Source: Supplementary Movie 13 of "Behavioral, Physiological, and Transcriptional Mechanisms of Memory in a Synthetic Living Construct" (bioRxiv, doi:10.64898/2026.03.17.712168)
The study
The authors make basal Xenobots, small self-propelled bodies that form from ectodermal explants (animal caps) of Xenopus laevis embryos, with no sculpting, scaffold or genetic editing. They have no nerves or muscles; cilia on multiciliated cells across the surface drive the surrounding fluid. The authors test how brief chemical stimuli affect them.

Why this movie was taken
To visualise the fluid flow around a mature (day 7) Xenobot before and after embryo extract, a homogenate of crushed stage 8/9 Xenopus embryos. Left panel, "- Extract": before the stimulus. Right panel, "+ Extract": after it. The Xenobot is the large body in each panel. Fine carmine dye particles in the medium are the flow tracers; Flowtrace processing combines successive frames, so moving particles appear as bright streaks, and a moving body can look smeared. Filmed in a glass depression slide on a dissecting microscope at 33 frames per second. No clock or scale bar is visible in the frames supplied; playback speed is not stated.

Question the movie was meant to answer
How do the flow pattern around the Xenobot and its own motion compare without and with embryo extract?

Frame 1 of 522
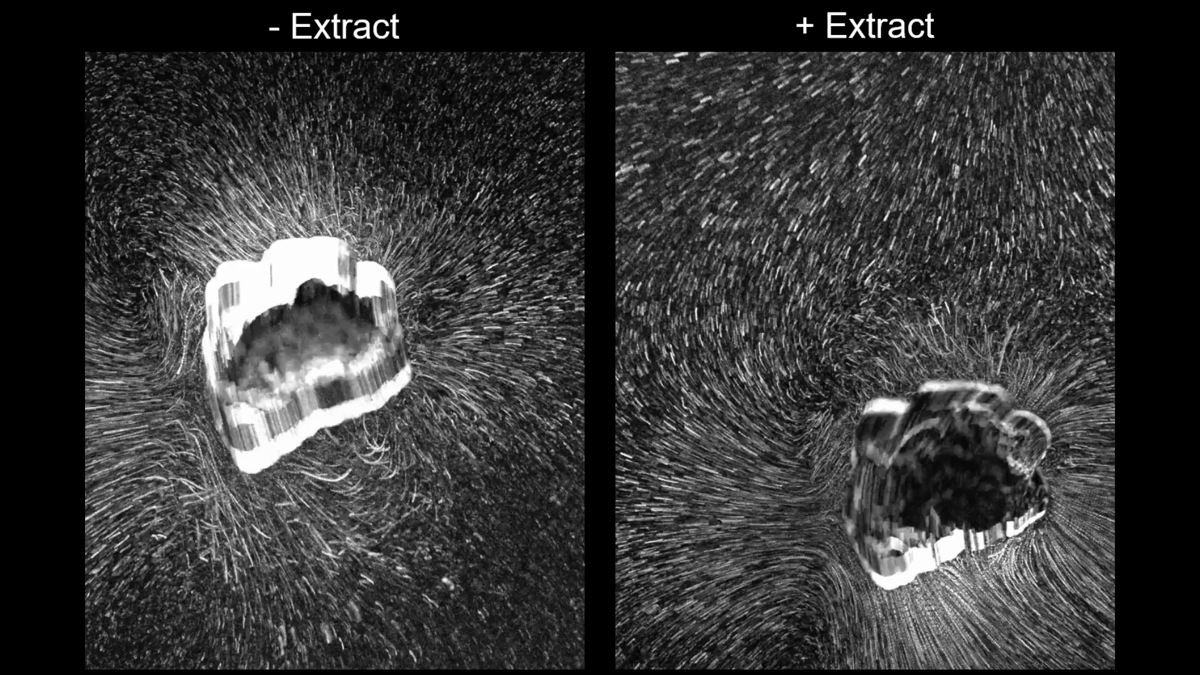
The Xenobot is a ball of embryonic ectoderm that has matured into a mucociliary epithelium. In Xenopus skin, such tissue combines multiciliated cells with mucus-secreting and ion-transporting cells. Each multiciliated cell bears many dynein-driven cilia, whose asymmetric strokes push fluid along the surface. At this scale viscosity dominates, so the body moves only while cilia beat, and its path depends on how their thrust sums over an irregular shape. The experiment asks whether material from crushed embryos, perhaps resembling a chemical sign of injury, changes that output.

Cilia are already driving flow in both conditions. Before extract, carmine tracks fan out from the lobed side and bend around the flanks, with small curls by the flatter edge, while tracks farther away are mostly short. After extract, longer, aligned tracks extend well away from the body, with a dense fan off the flatter edge and a curved stream beside one flank. The matching lobed outline suggests the same individual. Its smeared outline in both panels indicates that it moves during the combined frames, so the tracks mix pumping with displacement by the swimming body. One frame cannot give flow direction, nor establish that the extract altered ciliary beating.

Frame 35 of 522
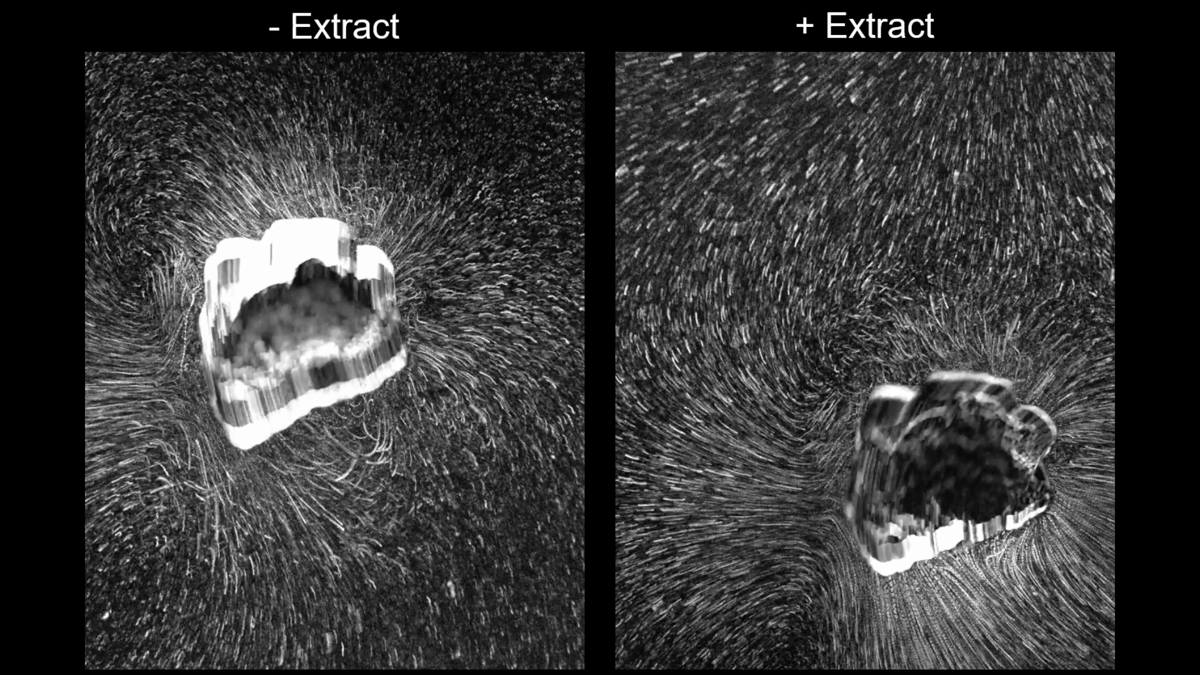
The Xenobot swims along a shallow curve in both recordings, so its cilia produce a net thrust and a net torque together. Before extract it advances lobes first by a little over a tenth of its width, veering only about 15 degrees from that axis, and turns by roughly 3 degrees. After extract it covers about half that distance, its lobes swing by a similar 3 to 4 degrees, and its course lies some 40 to 45 degrees off the lobes-first axis, away from the flank with the curved stream. The summed thrust is therefore weaker and points more sideways, unless drag on the glass diverts the body.

The flow pattern travels with the body. The fan at the lobes and the curls behind the flat edge persist before extract, while the dense fan behind that edge and the long curved stream along one flank persist after it. This persistence suggests that stably oriented ciliated patches are pumping. After extract, the slower body still has long, aligned tracks far from it, so its own displacement is unlikely to explain them. Possibly more ciliary output goes into fluid transport than into swimming; background drift in the dish could also contribute. Beat frequency is not resolved here, so faster beating remains a guess.

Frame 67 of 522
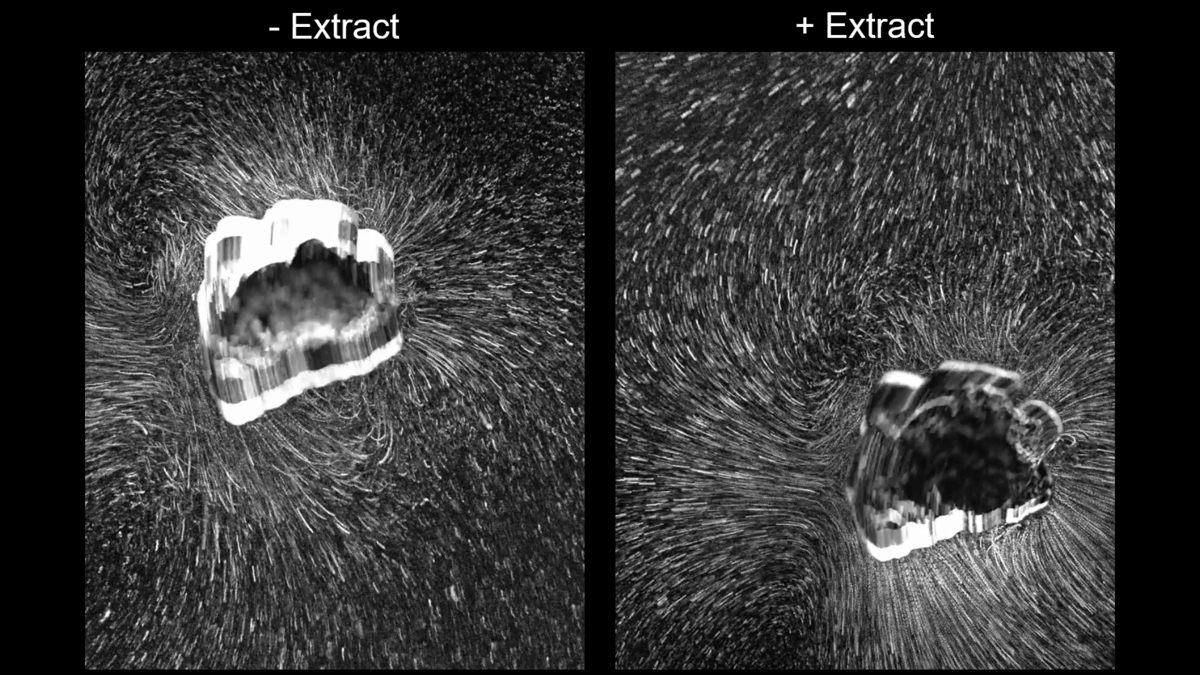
The Xenobot's cilia hold a steady output in both recordings, and neither path is straight. Before extract the body again advances about a tenth of its width, lobes first, while turning 2 to 3 degrees. After extract it moves roughly half as far and pivots by 3 to 4 degrees: the lobes swing away from the flank with the curved stream, while the flat edge tilts. It still moves sideways about as much as forward, so its centre is displaced as well as its outline turned.

With inertia negligible, continued turning needs a continuing torque, most likely from unequal ciliary drive on the two flanks, although drag against the glass or background flow could contribute. Day 7 Xenobots characteristically swim in circles [PMC12015265], so a steady torque is expected of an unstimulated one. The fan behind the flat edge and the flank stream keep their arrangement as the body turns after extract, so no ciliated region visibly starts or stops pumping. Before extract, carmine well behind the flat edge falls more into line, pointing away from the body, as if a rearward stream is lengthening. In Xenopus skin, beat direction is set by planar cell polarity and can be realigned by imposed flow [PMC9680496], so a change in stroke strength or timing is a likelier cause than reorientation, but individual cilia are not resolved.

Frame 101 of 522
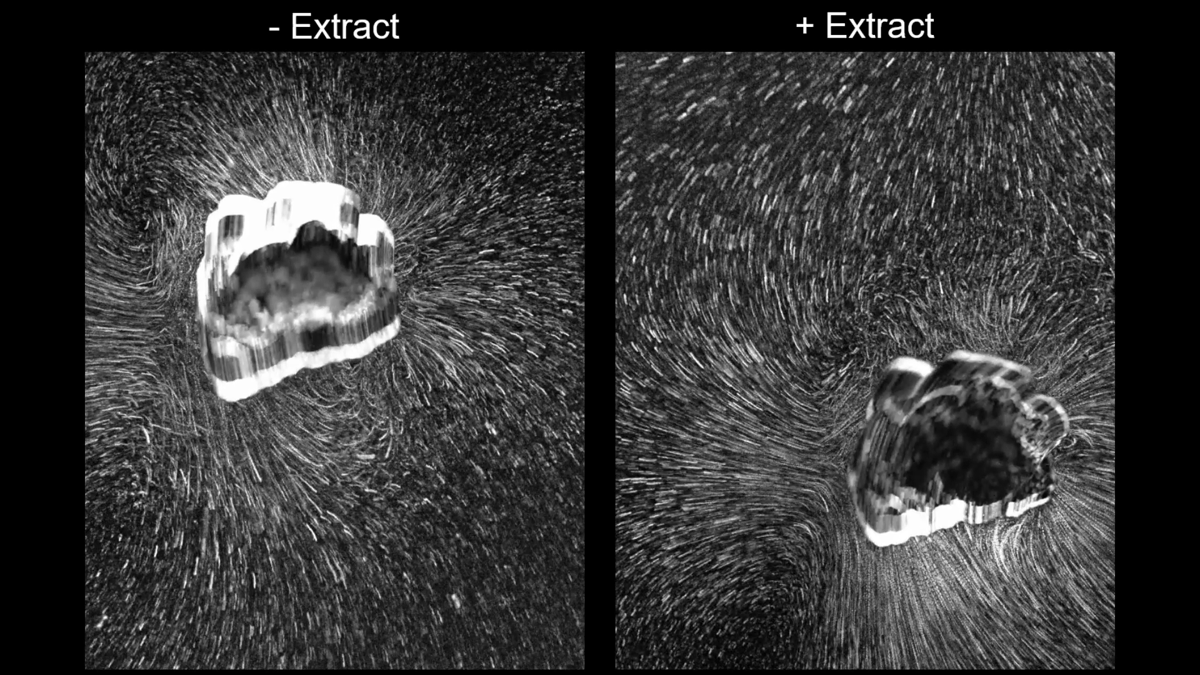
The Xenobot keeps the same curved swimming in each recording, so its summed ciliary thrust is steady, with no sign of the beat pausing. Before extract it again advances about a tenth of its width, lobes first, turning 2 to 3 degrees as the corner of the flat edge on one side gains steadily on the other. The loose swirl beside its lobed flank travels with it, as expected if fixed ciliated patches generate it, while the bright curls behind the flat edge fade, probably because their carmine is being dispersed or left behind. After extract it advances about half as far and pivots 3 to 4 degrees in the same direction, which supports a sustained torque rather than a passing disturbance.

The clearest change after extract is at the flat edge, near the corner farther from the curved stream. A small bright tangle of carmine there grows and is drawn out into hooked tracks close behind the body, while the surrounding fan stays straight. Carmine is probably being caught in a small eddy where neighbouring ciliary streams meet, or bound into a mucus strand; a local change in beating is possible but cannot be seen here.

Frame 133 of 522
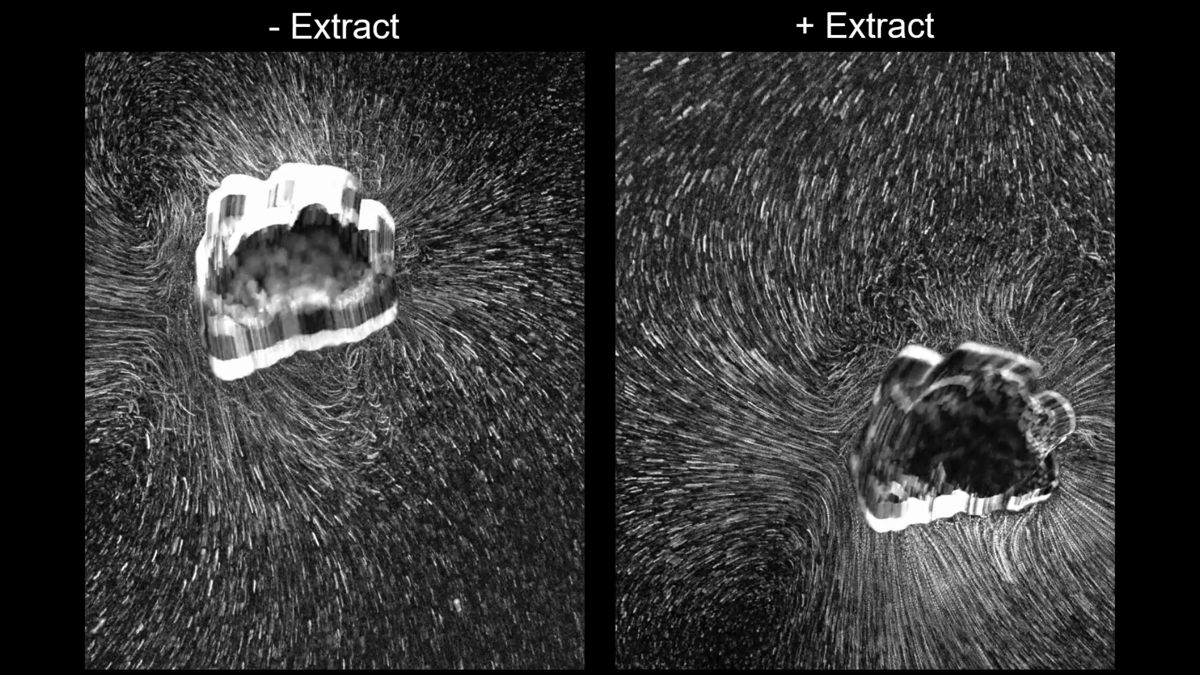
The Xenobot's ciliary thrust stays steady in both recordings. Before extract, the body advances a little under a tenth of its width, lobes first, and turns about 2 degrees, so the torques from its two flanks do not quite cancel.

After extract, the body turns a little faster, by about 3 degrees, while moving roughly half as far. The corner of the flat edge nearest the curved stream moves about three times as far as the opposite corner, against one and a half times before extract. The stream side is therefore driven ahead of the other, consistent with stronger net thrust there, weaker thrust opposite, or unequal drag from the glass. The stream and rear fan persist, so these pumping regions remain active, and beside them a patch of short, disordered tracks is opening up, probably the slow core of an eddy.

The hooked tracks behind the flat edge lose some of their curl and are drawn out away from the body, though they are not weaker. This argues against a fixed eddy holding them; carmine, perhaps in loose mucus, is more likely being carried rearward, although the frame-combining also blends older tracks.

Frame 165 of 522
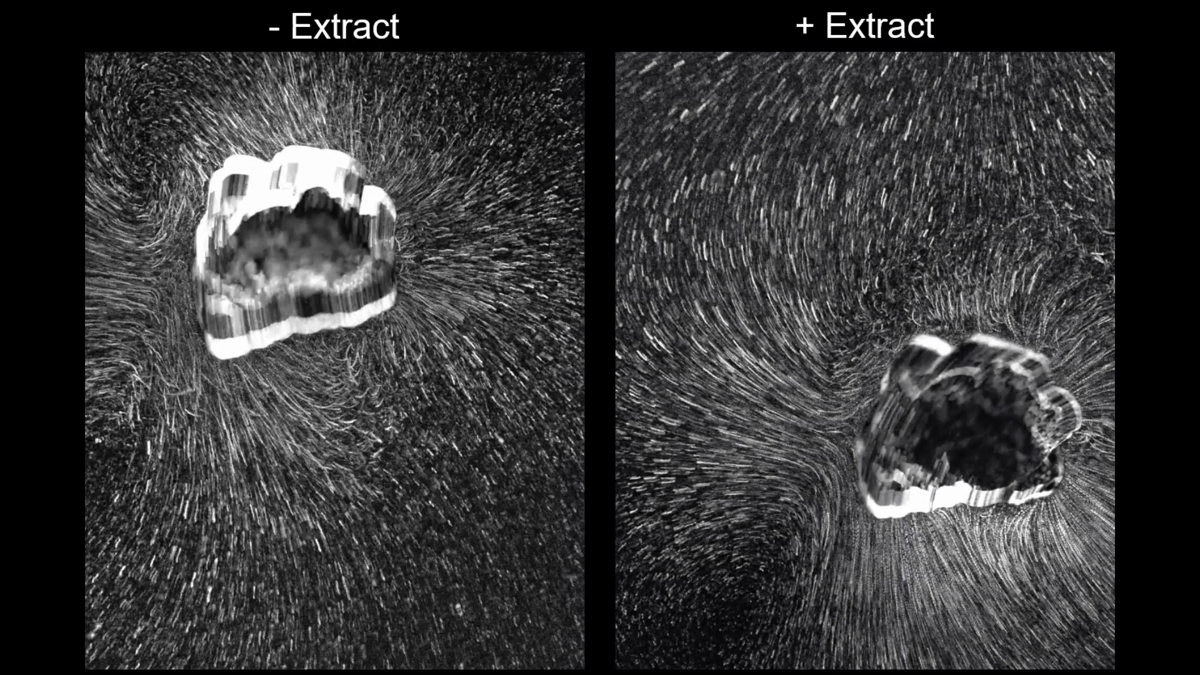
After extract, the Xenobot's rear ciliary stream pulls out the hooked tracks behind the flat edge: they lose their tight curl and become a curved spray near the slower corner, while the rest of the fan stays straight. Carmine is still concentrated there, so the site is not cleared. A clump held in mucus and drawn out by the flow would fit, as would a lasting meeting of streams.

Propulsion is otherwise unchanged. Before extract the body advances about a tenth of its width and turns 2 to 3 degrees; after extract it covers slightly more than half that distance and turns about 3 degrees, its stream-side corner moving about three times as far as the opposite one.

The flow after extract now reads as a connected circuit. Tracks converge on one flank, bend along it and join the rear fan, beside a darker zone of short tracks that is probably the slow core of a recirculating eddy. The streaks close to the body do not by themselves show direction, but a velocity map from the same study, of what looks like the same body (Supplementary Movie 15), has fluid entering at that flank and leaving behind the flat edge.

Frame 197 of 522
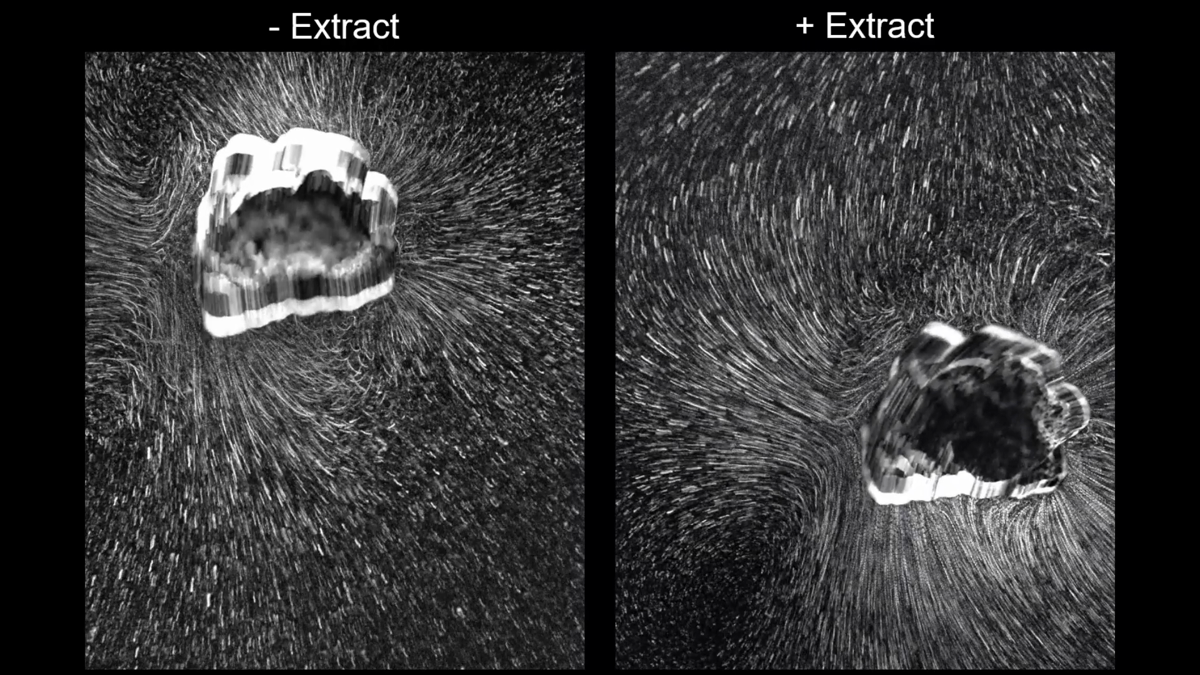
The Xenobot's ciliary drive is still steady in both recordings, and both paths keep curving the same way. After extract, the stream-side corner of its flat edge moves about three times as far as the opposite corner, while the lobes swing away from the stream by 3 to 4 degrees. The body is turning about a point roughly half a width outside its slower flank, so it follows a tight arc rather than spinning in place. Before extract the body again advances about a tenth of its width and turns nearly 3 degrees, on a much wider arc because it travels faster.

The converging flank stream and rear fan after extract keep their form as the body turns, consistent with fluid being pumped by the same ciliated regions. The disordered patch beside them is now at its clearest, as expected for the slow core of an eddy carried along with the body. Short curved tracks remain behind the flat edge, toward the slower corner. Their persistence weakens the idea of a single passing clump and favours a lasting, fluctuating meeting of neighbouring streams.

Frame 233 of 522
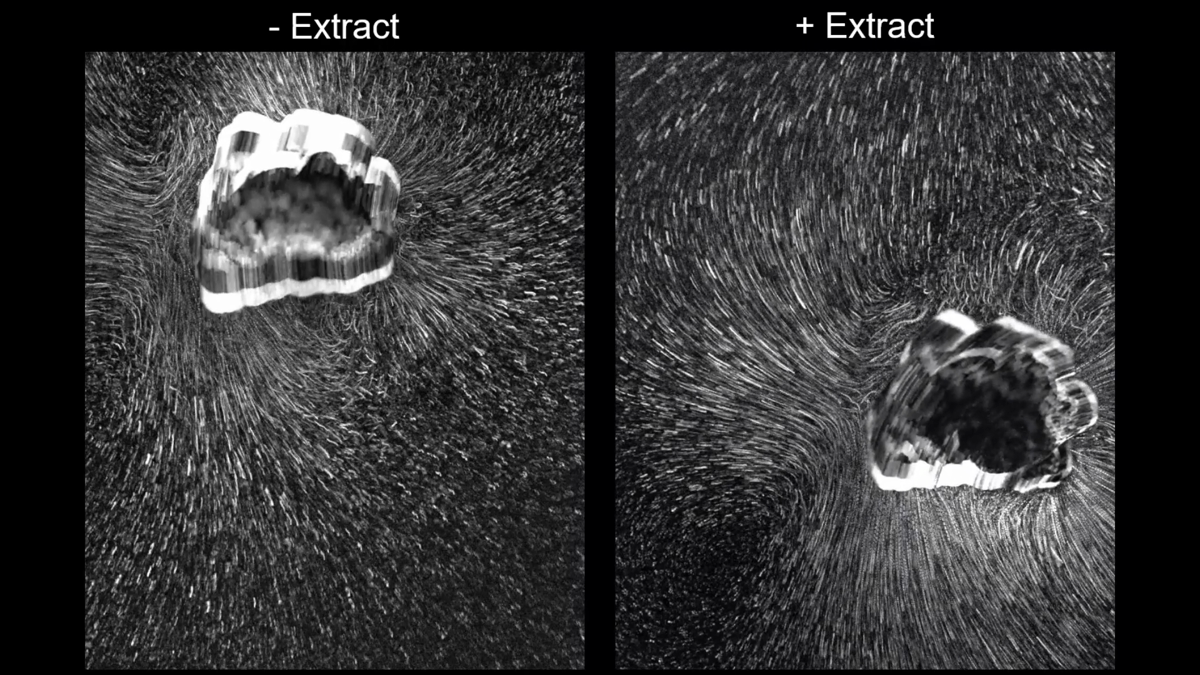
The curved tracks behind the flat edge have persisted and brightened after extract, so the Xenobot's neighbouring ciliary streams probably do meet there in a small, fluctuating eddy. The hooks are clear again near the slower corner, while the rest of the rear fan stays straight. My passing-clump explanation is therefore weaker, although carmine caught in mucus could still gather at such a site.

After extract the body keeps pivoting the same way, by nearly 4 degrees, its stream-side corner outpacing the opposite one. Relative to its own axis it still moves away from the flank stream about as much as forward, as it has from the start. A thrust direction that turns with the body is more easily explained by the layout of ciliary drive than by a uniform drift of the medium.

Before extract the body advances about a tenth of its width and turns about 3 degrees in the same sense, at its usual rate. The turning bias is therefore probably partly built into this body's shape and ciliary layout, and extract may strengthen it rather than create it.

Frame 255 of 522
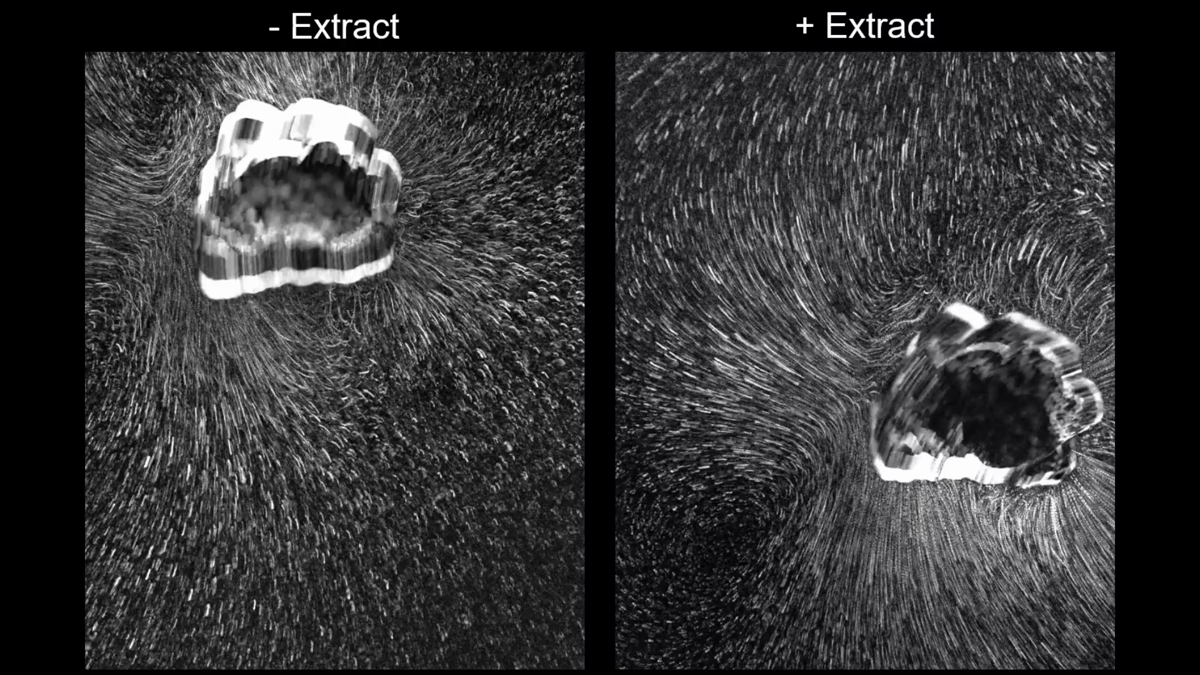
The Xenobot's summed ciliary thrust holds constant in both recordings. Before extract it advances, lobes first, by slightly less than a tenth of its width, matching the shorter interval, and turns about 2 degrees, its stream-side corner moving nearly twice as far as the other. The turn has continued, which supports a built-in bias. Far from the body, beside the slower flank, many short tracks now carry similar small hooks. A shared kink across so many carmine particles more likely reflects a jolt or drift of the medium than a change in ciliary beating.

After extract the stream-side corner still outpaces the other, so the torque persists, with sideways displacement comparable to forward travel. The hooks behind the slower corner remain and extend farther rearward, favouring a sustained, fluctuating meeting of ciliary streams there, possibly with carmine held in mucus. Tracks also curl ahead of the lobes beside the flank stream, probably a second recirculation where opposing flows meet.

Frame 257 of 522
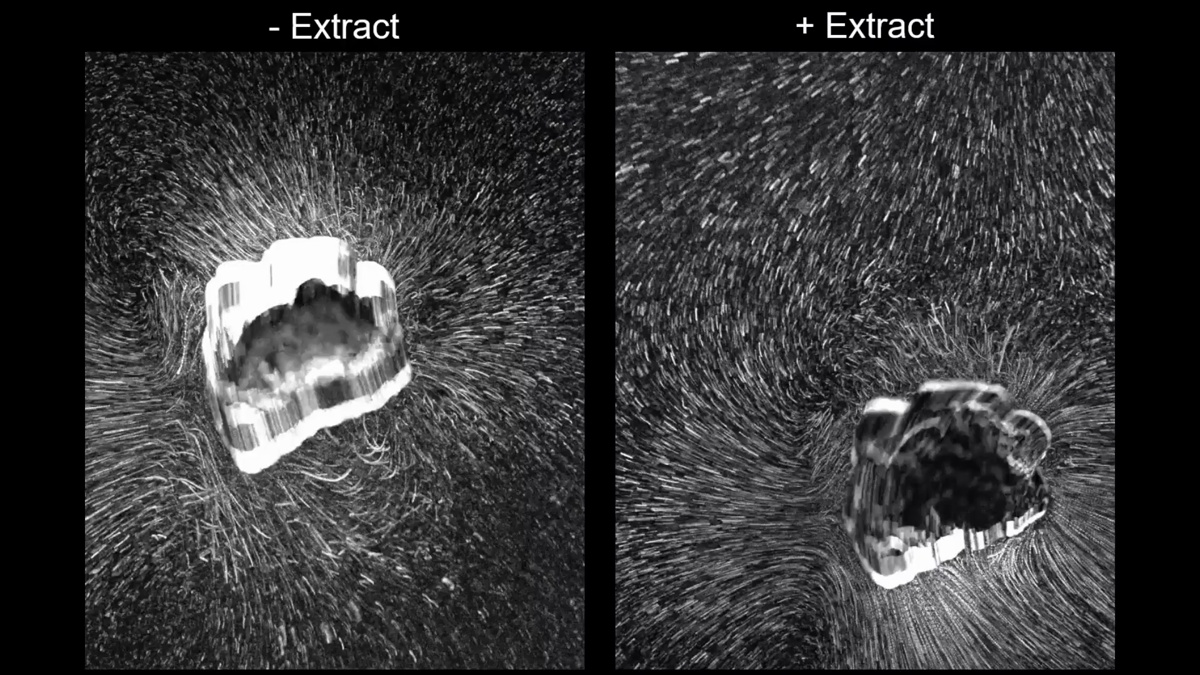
The Xenobot did not do this: each recording restarts. The body before extract shifts backwards by most of its width in one frame step, and the one after extract follows a frame later, with the surrounding tracks replaced at once. Cilia cannot carry a viscous-dominated body backwards that fast, and the poses and flow match the opening.

The restart allows a start-to-end comparison. Before extract the flat edge rotates about 20 degrees over the recording, in the same sense as the 25 to 27 degrees after extract. A turning bias is therefore probably built into its shape and ciliary layout. After extract it travels only a little over half as far, so it turns more than twice as much per distance covered: its arc has a radius of about one body width, against a little over two before. Extract thus goes with weaker propulsion and a slightly faster turn, consistent with a shift in the balance of an existing ciliary imbalance, though drag or drift could contribute. Bright hooks behind the slower corner are weaker at the restart than at the end of the post-extract run, so carmine built up there during it.

